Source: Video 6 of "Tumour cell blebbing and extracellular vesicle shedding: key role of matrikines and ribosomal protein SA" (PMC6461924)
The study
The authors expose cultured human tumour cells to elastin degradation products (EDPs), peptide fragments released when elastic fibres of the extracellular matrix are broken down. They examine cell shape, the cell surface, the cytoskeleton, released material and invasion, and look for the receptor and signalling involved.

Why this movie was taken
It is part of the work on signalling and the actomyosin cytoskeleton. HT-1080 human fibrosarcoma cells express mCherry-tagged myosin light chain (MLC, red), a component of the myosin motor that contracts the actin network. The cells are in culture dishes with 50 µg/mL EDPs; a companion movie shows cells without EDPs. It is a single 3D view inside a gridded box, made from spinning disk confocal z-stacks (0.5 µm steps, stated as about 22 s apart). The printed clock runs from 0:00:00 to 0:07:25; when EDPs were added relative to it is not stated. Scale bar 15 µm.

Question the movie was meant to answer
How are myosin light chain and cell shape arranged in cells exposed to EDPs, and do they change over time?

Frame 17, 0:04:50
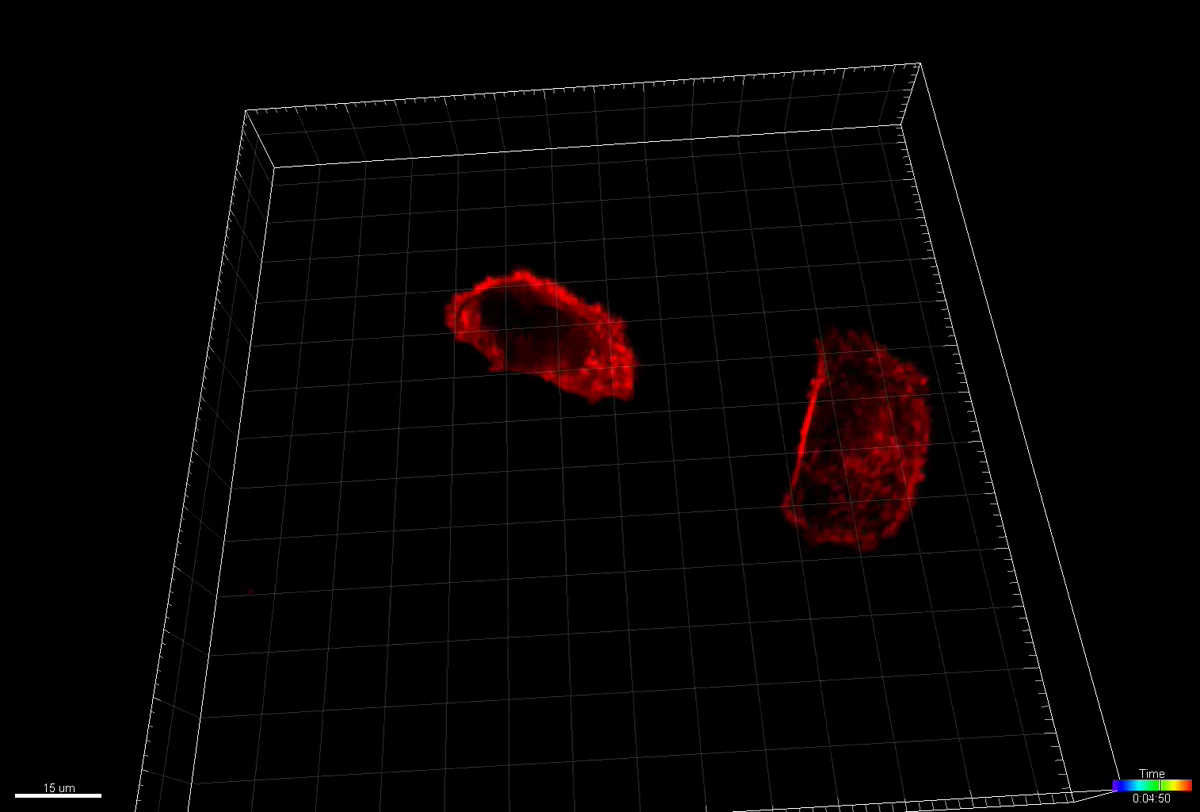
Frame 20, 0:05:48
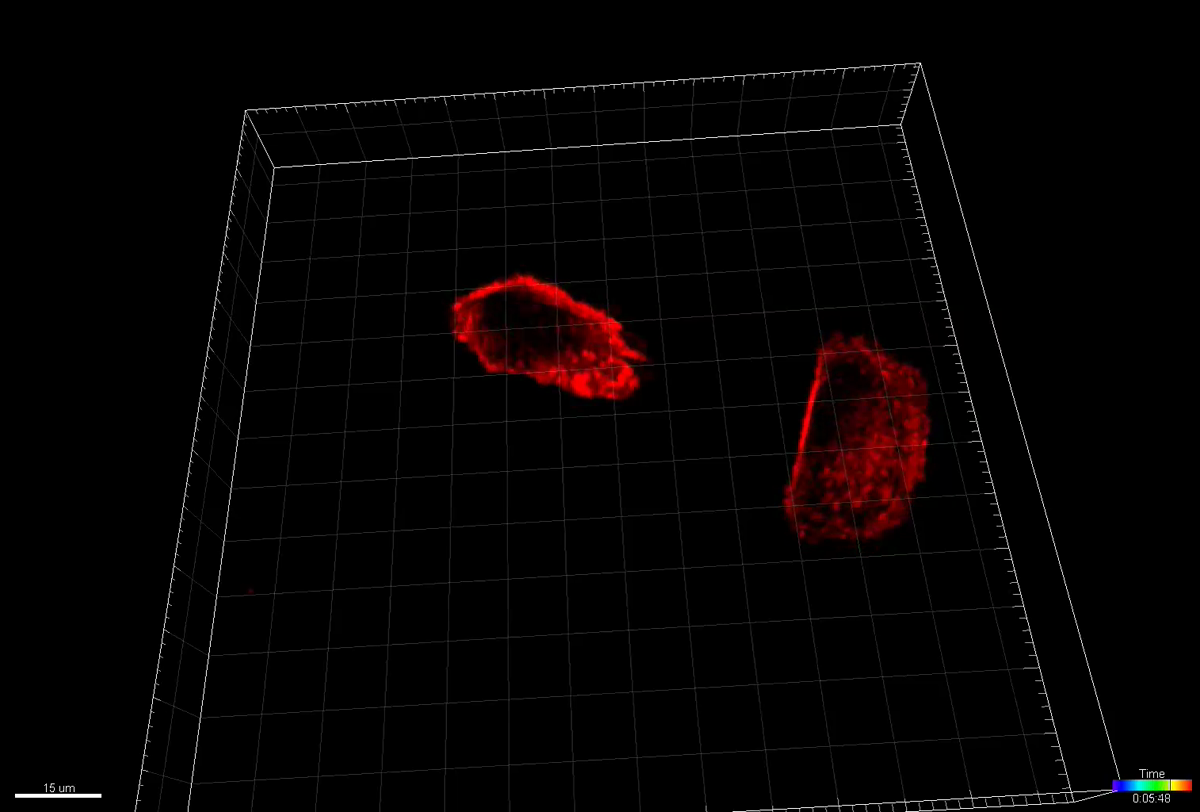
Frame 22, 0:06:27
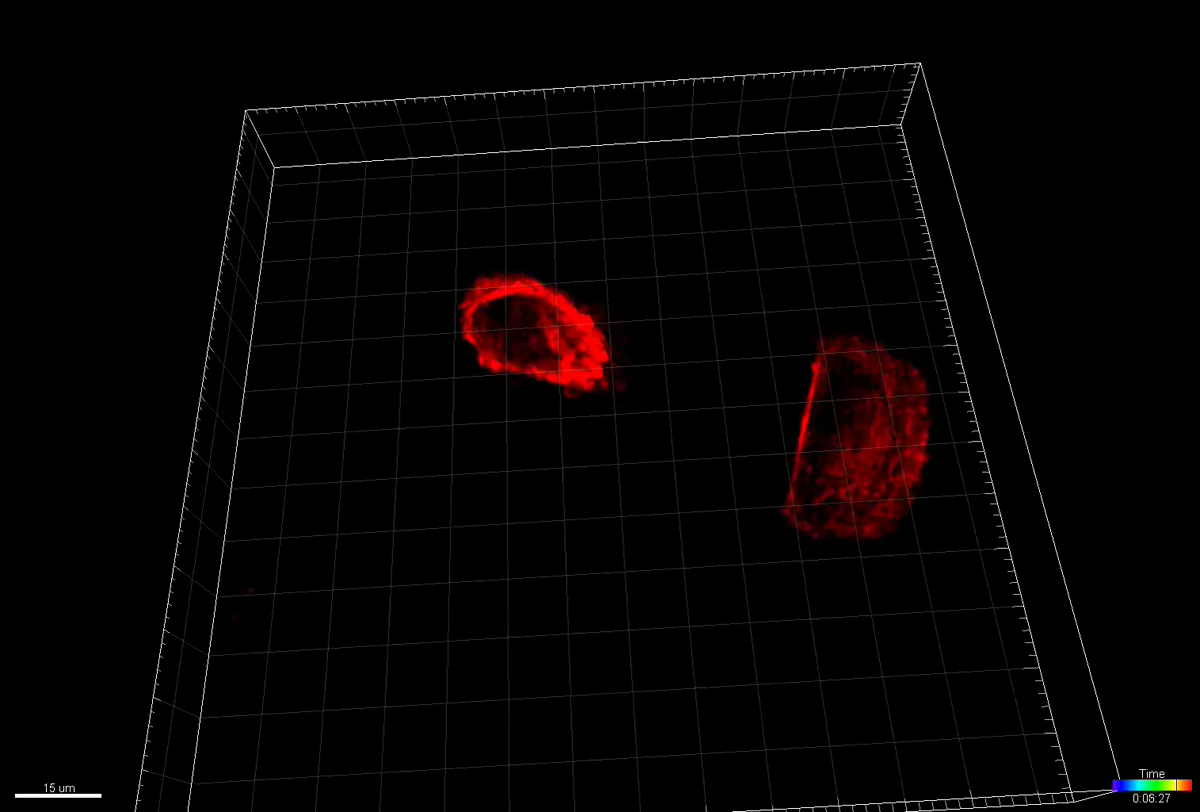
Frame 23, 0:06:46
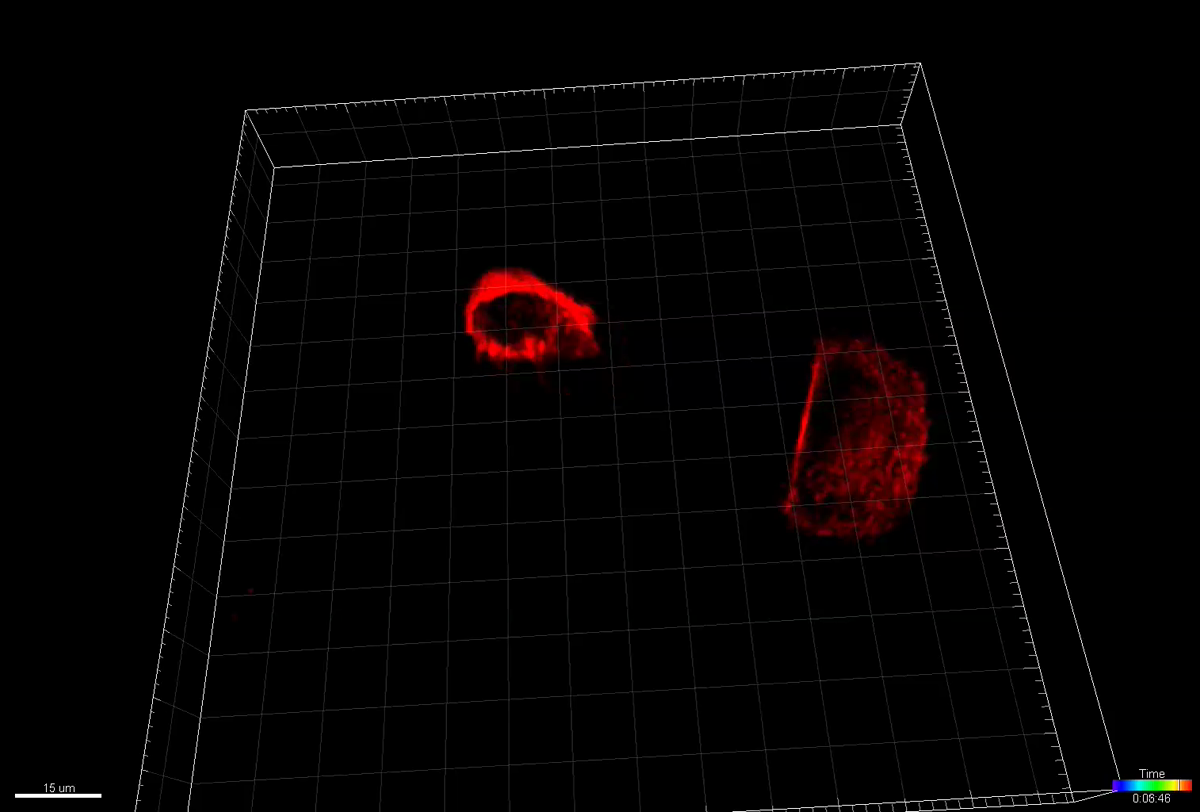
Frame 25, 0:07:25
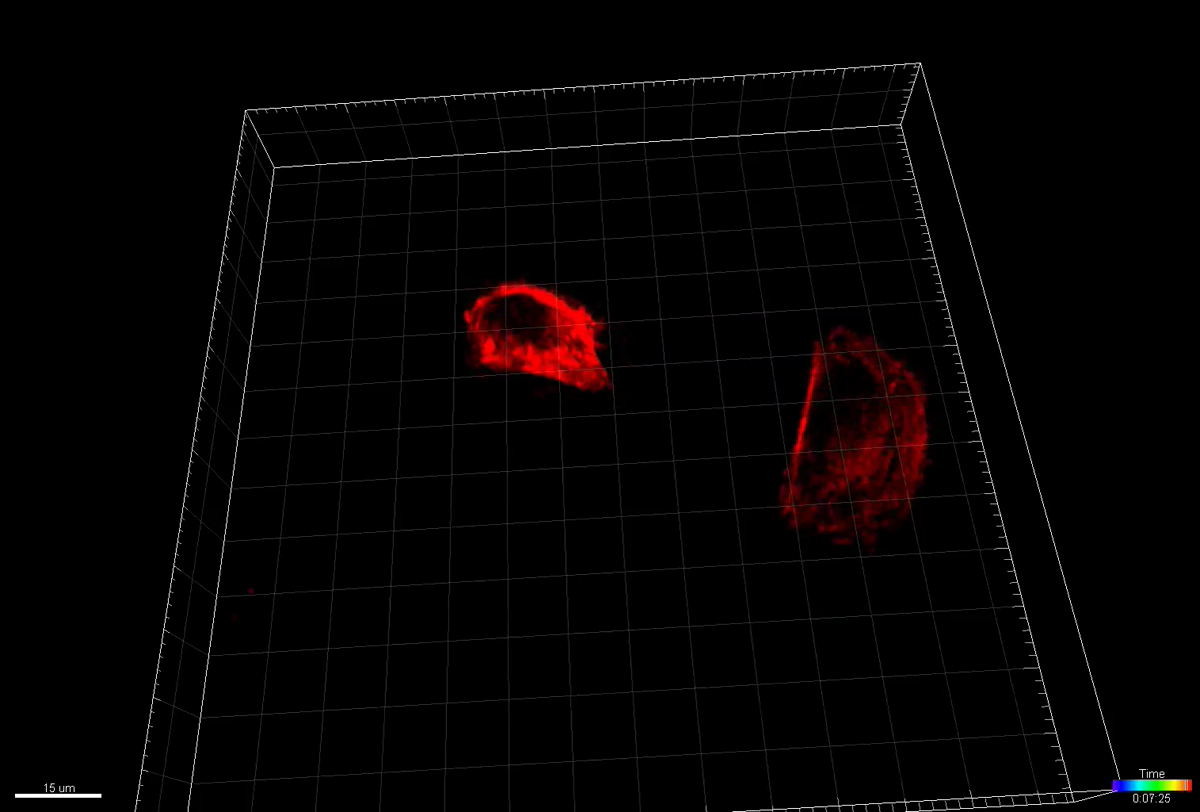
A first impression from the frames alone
The lower corner disappears from the MLC signal, returns to the same place, then fills with MLC. Seen: the corner and underside recede sharply at 6:46, leaving faint strands; a dim wedge occupies nearly the same ground at 7:05 and MLC fills it by 7:25 without moving its tip. Inference: the cell may recoil and re-spread along retraction fibres or surviving adhesions, giving it a spatial memory of its former outline. Alternatively a thin edge never leaves and only loses and regains MLC, which would be a fast, reversible local myosin clearance. Either would be informative.

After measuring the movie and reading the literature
Blebbing cell corner retracts, then partly refills
In one of two filmed tumour cells, one corner once pulled in by several micrometres, left faint strands, and about 20 seconds later a myosin-poor bulge partly refilled the same ground and then gained myosin, most likely a contraction followed by an ordinary bleb or re-spreading step.

What cannot be tested comes first: there is no membrane or adhesion marker and no raw stack, and the claim rests on one event in one of two cells.

The smaller cell had been blebbing for minutes: dim protrusions appear for single frames at 4, 11 and 16. From frame 18 to 22 its myosin becomes brighter, near-saturated pixels rising from 614 to 2614, although frames 1-2 were almost as bright without any recoil. At 6:46 (frame 23) the lower corner and underside are gone.

The observation holds. The lower edge recedes 3.8 µm on average and up to 8.6 µm within 19 s, then re-advances up to 6.9 µm. About 17-20% of the outline is missing in that frame alone, against at most 2.2% in others at thresholds 15-40. No cell without EDPs does this: three single control cells reach at most 3.5% and a faint connected structure 4.8%. In an EDP movie with another label, two blebbing cells together reach 7.5%, or 12% in the crop of a blebbing pole. The larger cell's top and bottom edges stay within 3 px from frame 22 to 23, which excludes a field-wide fault. A shift of this one cell out of the imaged planes is not excluded, and the small upward shift of its top rim would fit that too.

The likeliest reading is contraction and recovery. Strands remain inside the old footprint. The wedge reads zero, then 30, then 137; at 7:05 it is dim with a brighter margin, as expected before a cortex forms in a bleb or re-spreading edge. A standing edge that merely loses myosin fits less well, because even the diffuse signal vanishes, though a very thin sheet could be clipped.

The proposed spatial memory is not supported. Ninety per cent of the regained area lies inside the former outline, but a plain advance down and to the right gives 87%. Only 62-72% of the lost area returns, and 20% stays dark.

The paper reports bleb cycles and reversible rounding, but cites this movie only for disorganised MLC, and its MLC figure is one still per condition. Myosin-poor blebs that later gain cortex are standard; footprint memory through retraction fibres is known in mitosis. What is left is one striking, unrepeated example.

Verdict: a real event, mostly ordinary bleb biology. Membrane and paxillin markers at 1-2 s intervals, over many events, would be needed to test guidance.

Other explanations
1. Thin edge stays and only loses and regains MLC (about 10%). Against: ROI falls to zero, below all three earlier dim protrusions (16-72) and the f24 wedge (30), and the top rim moves at the same time. For: no membrane marker; the renderer may clip very dim signal, so a thin sheet is not excluded.
2. Cell-specific lift out of the imaged planes, or motion during the stack (about 15%). Against: the larger cell's top and bottom move at most 3 px from f22 to f23 and its total falls 5% within a steady decline, so no field-wide fault; strands remain. For: oblique view, the upward rim shift, no raw stack. The test needed (side views of the stack) cannot be run.
3. Display threshold or bleaching (about 3%). Against: same at thresholds 15-40, and signal recovers.
Remembered versus unguided return is a separate question within the best explanation: unguided advance down-right suffices.

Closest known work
Nearest for bleb refilling: PMC9337749 (opened in passages), review: cortex re-forms late in bleb expansion and contracts the bleb or drives a consecutive one. Same: myosin-poor bulge, then cortex. Differs: no whole-corner collapse in the passages read.
Nearest for footprint return: PMC7614879 (opened): retraction fibres give mitotic cells a memory of interphase shape and daughters re-occupy the footprint; Ras severs fibres. Same: return to a former outline. Differs: mitosis, minutes, many cells, formal similarity index.
PMC10165398 (opened): interphase HeLa cells round by actomyosin remodelling and leave fibres, but adhesions slip; enzyme treatment, without blebbing.
PMC4632591 (opened): bleb retraction model; cortex re-forms after 10-30 s.
PMC10778383 (opened): HT1080 blebbing is biased to edges poor in vimentin filaments.
PMC2064524 (Charras 2006): could not be opened, a lead only.
Left as new: only that one blebbing interphase HT-1080 cell shows a large recoil and partial refill, with MLC imaged, within about 40 s.

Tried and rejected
- Footprint memory from overlap: rejected as shown, after directional nulls.
- Field-wide z fault or drift: rejected. Threshold artefact: rejected at 15-40; threshold 90 is noisier.
- My first control boxes clipped two control cells (the 55% value in a check and the 4.7% in a check are unreliable); redone with whole cells, at most 3.5% for single cells and 4.8% for the faint structure.
- Tip immobile: stable within about 2 px from f24 to f25 at threshold 40, but not at the f20-21 position.
- Rim brightening as a trigger: not established; f1-2 are comparably bright without recoil.
- Stack depth, cell height and the dish-side face could not be determined.

